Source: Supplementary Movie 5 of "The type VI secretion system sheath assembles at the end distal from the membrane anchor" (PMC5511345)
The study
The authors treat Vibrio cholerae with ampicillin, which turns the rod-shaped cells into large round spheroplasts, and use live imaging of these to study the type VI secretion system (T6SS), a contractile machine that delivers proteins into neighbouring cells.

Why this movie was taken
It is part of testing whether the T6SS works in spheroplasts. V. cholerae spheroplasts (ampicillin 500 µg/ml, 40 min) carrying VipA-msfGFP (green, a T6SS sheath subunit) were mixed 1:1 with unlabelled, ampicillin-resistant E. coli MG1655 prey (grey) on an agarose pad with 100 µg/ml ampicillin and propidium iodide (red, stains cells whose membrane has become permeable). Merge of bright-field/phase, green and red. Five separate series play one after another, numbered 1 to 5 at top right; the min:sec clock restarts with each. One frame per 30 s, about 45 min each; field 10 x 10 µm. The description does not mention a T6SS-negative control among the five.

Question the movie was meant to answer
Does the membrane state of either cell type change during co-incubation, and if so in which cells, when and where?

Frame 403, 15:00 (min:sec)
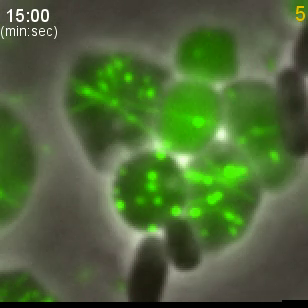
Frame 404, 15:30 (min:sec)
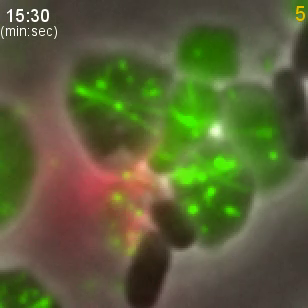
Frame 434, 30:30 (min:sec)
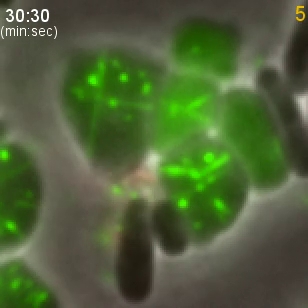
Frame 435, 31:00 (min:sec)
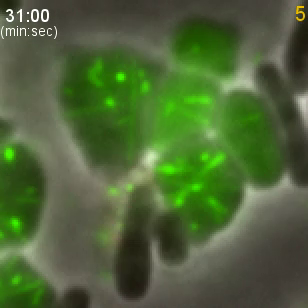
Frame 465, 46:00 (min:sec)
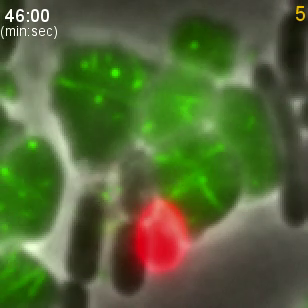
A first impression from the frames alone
Dye enters first, then the prey balloons and keeps its swollen shape. Seen: the prey tapers at its Vibrio-side end at 31:30, takes up propidium iodide at 32:00 and fills with it by 33:30. It then widens into a teardrop until about 39:30 and holds that form to 46:00. The other corpses either kept their rod shape (series 1 and 2) or collapsed into wedges (series 3 and 4). Established: E. coli peptidoglycan normally prevents ballooning. Inference: a membrane leaky to a small dye but still holding macromolecules could swell by colloid-osmotic water entry once the wall is cut. That would need both a membrane lesion and a wall lesion, with the membrane lesion first. Dye glare exaggerates the width, so the outline needs confirming.

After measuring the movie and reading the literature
Ballooning prey cell is overexposed dye glare
One dying E. coli cell seems to balloon in this movie, but in the phase-contrast image it keeps its width and its dark body shrinks, so the apparent swelling is most likely the glow of an overexposed dye signal.

What came out against my reading first: the red channel alone does not prove glare. A source of fixed outline that only brightens reproduces the red areas within about 8%, but a widening source fits slightly better with more free parameters. My earlier argument from the constant shape of the red tail is withdrawn. The case rests on phase contrast, and on 1 of 1 cell.

What is seen. Until 30:30 the short E. coli lies against the lower-right Vibrio spheroplast. By 31:30 it has turned and slid down, and its Vibrio-side end is narrow and pale in phase, without detectable dye. Dye appears at 32:00, brightest at that tip, and fills the body by 33:30. The reader's dye timing is right.

What is not seen is ballooning. Between 33:30 and 46:00 the red patch widens from 1.04 to 1.82 um with its centre already clipped, while the phase body goes from 0.88 to 0.78 um and the dark area falls at three thresholds. A 10% artificial widening raises the same reading to 0.99 um. Most directly, the 1,754 pixels that turn red after 33:30 do not darken in phase; they go from 50.6 to 55.9, and the side facing open agar stays near 100, against 24-32 in the cell core. A body growing into those pixels should have darkened them. This meets the refutation the first reader set.

What is inferred. The growth of the red patch is best put down to saturated display of blurred dye light. The series 2 corpse also gains a wider red patch as it clips (0.64 to 1.15 um), though series 1 clips without widening, so this is not a rule. DNA leaking around the corpse could add to it. Thickening in z, or a very pale bleb, is untested.

Interpretation. Colloid-osmotic swelling after wall damage has no lateral swelling to explain. The shrinking dark body fits lost contents or turgor, which is untested. The other four series' main corpses show no ballooning in phase by eye only.

Context. The source paper's text, Figure 2 and Supplementary Figure 2 report T6SS-dependent dye entry; no mention of prey swelling was found. The nearest work opened, PMC7274471, shows real prey rounding under osmoprotection, with membranes that exclude PI, unlike this cell. Nothing is left as an established new result.

Verdict: taper and dye entry confirmed in one cell; ballooning very probably a display artefact (92%). Why the cell moved and tapered before dye entry is undetermined.

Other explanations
1. Real lateral ballooning (wall cut plus leaky membrane), about 4%: for, the slightly better free-outline red fit; against, phase width, phase area and no darkening of newly red pixels, with a 10% widening detectable. 
2. Swelling only in z, or a very pale ghost bleb, about 4%: would leave the phase outline almost unchanged; not excluded in one plane. 
3. DNA leaking beyond the body so that the dye source really widens without the cell swelling: phase would not show it, and the red fits cannot tell it from glare; not excluded, and also not ballooning. 
4. Taper as first sign of attack versus passive squeezing: from 434 to 436 the prey turns and slides (local image change 9.8 and 13.5 against 1.3-2.0 before) beside an elongating neighbour; cause not separable at 30 s per frame.

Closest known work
Nearest, PMC7274471 (opened, passages): E. coli hit by A. baylyi with the wall-cutting effector Tae1 lyses fast without osmoprotectant, and with it blebs into spheroplasts that exclude PI. Same: T6SS prey, PI, agarose pads, time-lapse. Differs: real rounding there goes with intact membranes; the cell here is PI-positive and does not round in phase. Left as new: nothing established. 
PMC6899460 (opened, passages): VgrG2b toxin gives bulges at septation sites; other attacker and effector. 
PMC8386463 (opened, passages): TpeV of V. cholerae permeabilises prey to PI; no swelling passage found. 
PMC9927483 (not opened; abstract): wall-degrading VgrG3cp of V. cholerae. 
PMC5511345: source paper, opened.

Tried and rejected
Tail-shape test: outside ratios stay nearly constant from 440 on (0.58-0.67 and 0.38-0.43), which I first took as proof of a fixed source; withdrawn, because a near-exponential tail keeps its ratio when its source edge moves too. Fixed versus free outline fit: does not discriminate, slightly favours widening, and the fitted blurs (about 9 px exponential versus 7 px core plus 33 px halo) are not a measured PSF. Width reading at 435 discarded (trace ran into the spheroplast); 436 is a transition frame (0.98 um). Dark-area values depend on threshold, so only the trend is used; the height at threshold 60 is not monotonic (1.92, 1.85, 2.08, then 1.23 um). Field shift at 434-435 is 1.9 px, about 0.1 px or less later. Search for saturation artefacts found nothing specific. Tests named but not possible here: raw unclipped red, z-stack, prey with cytoplasmic and periplasmic proteins, wall label, effector mutants, osmolyte.

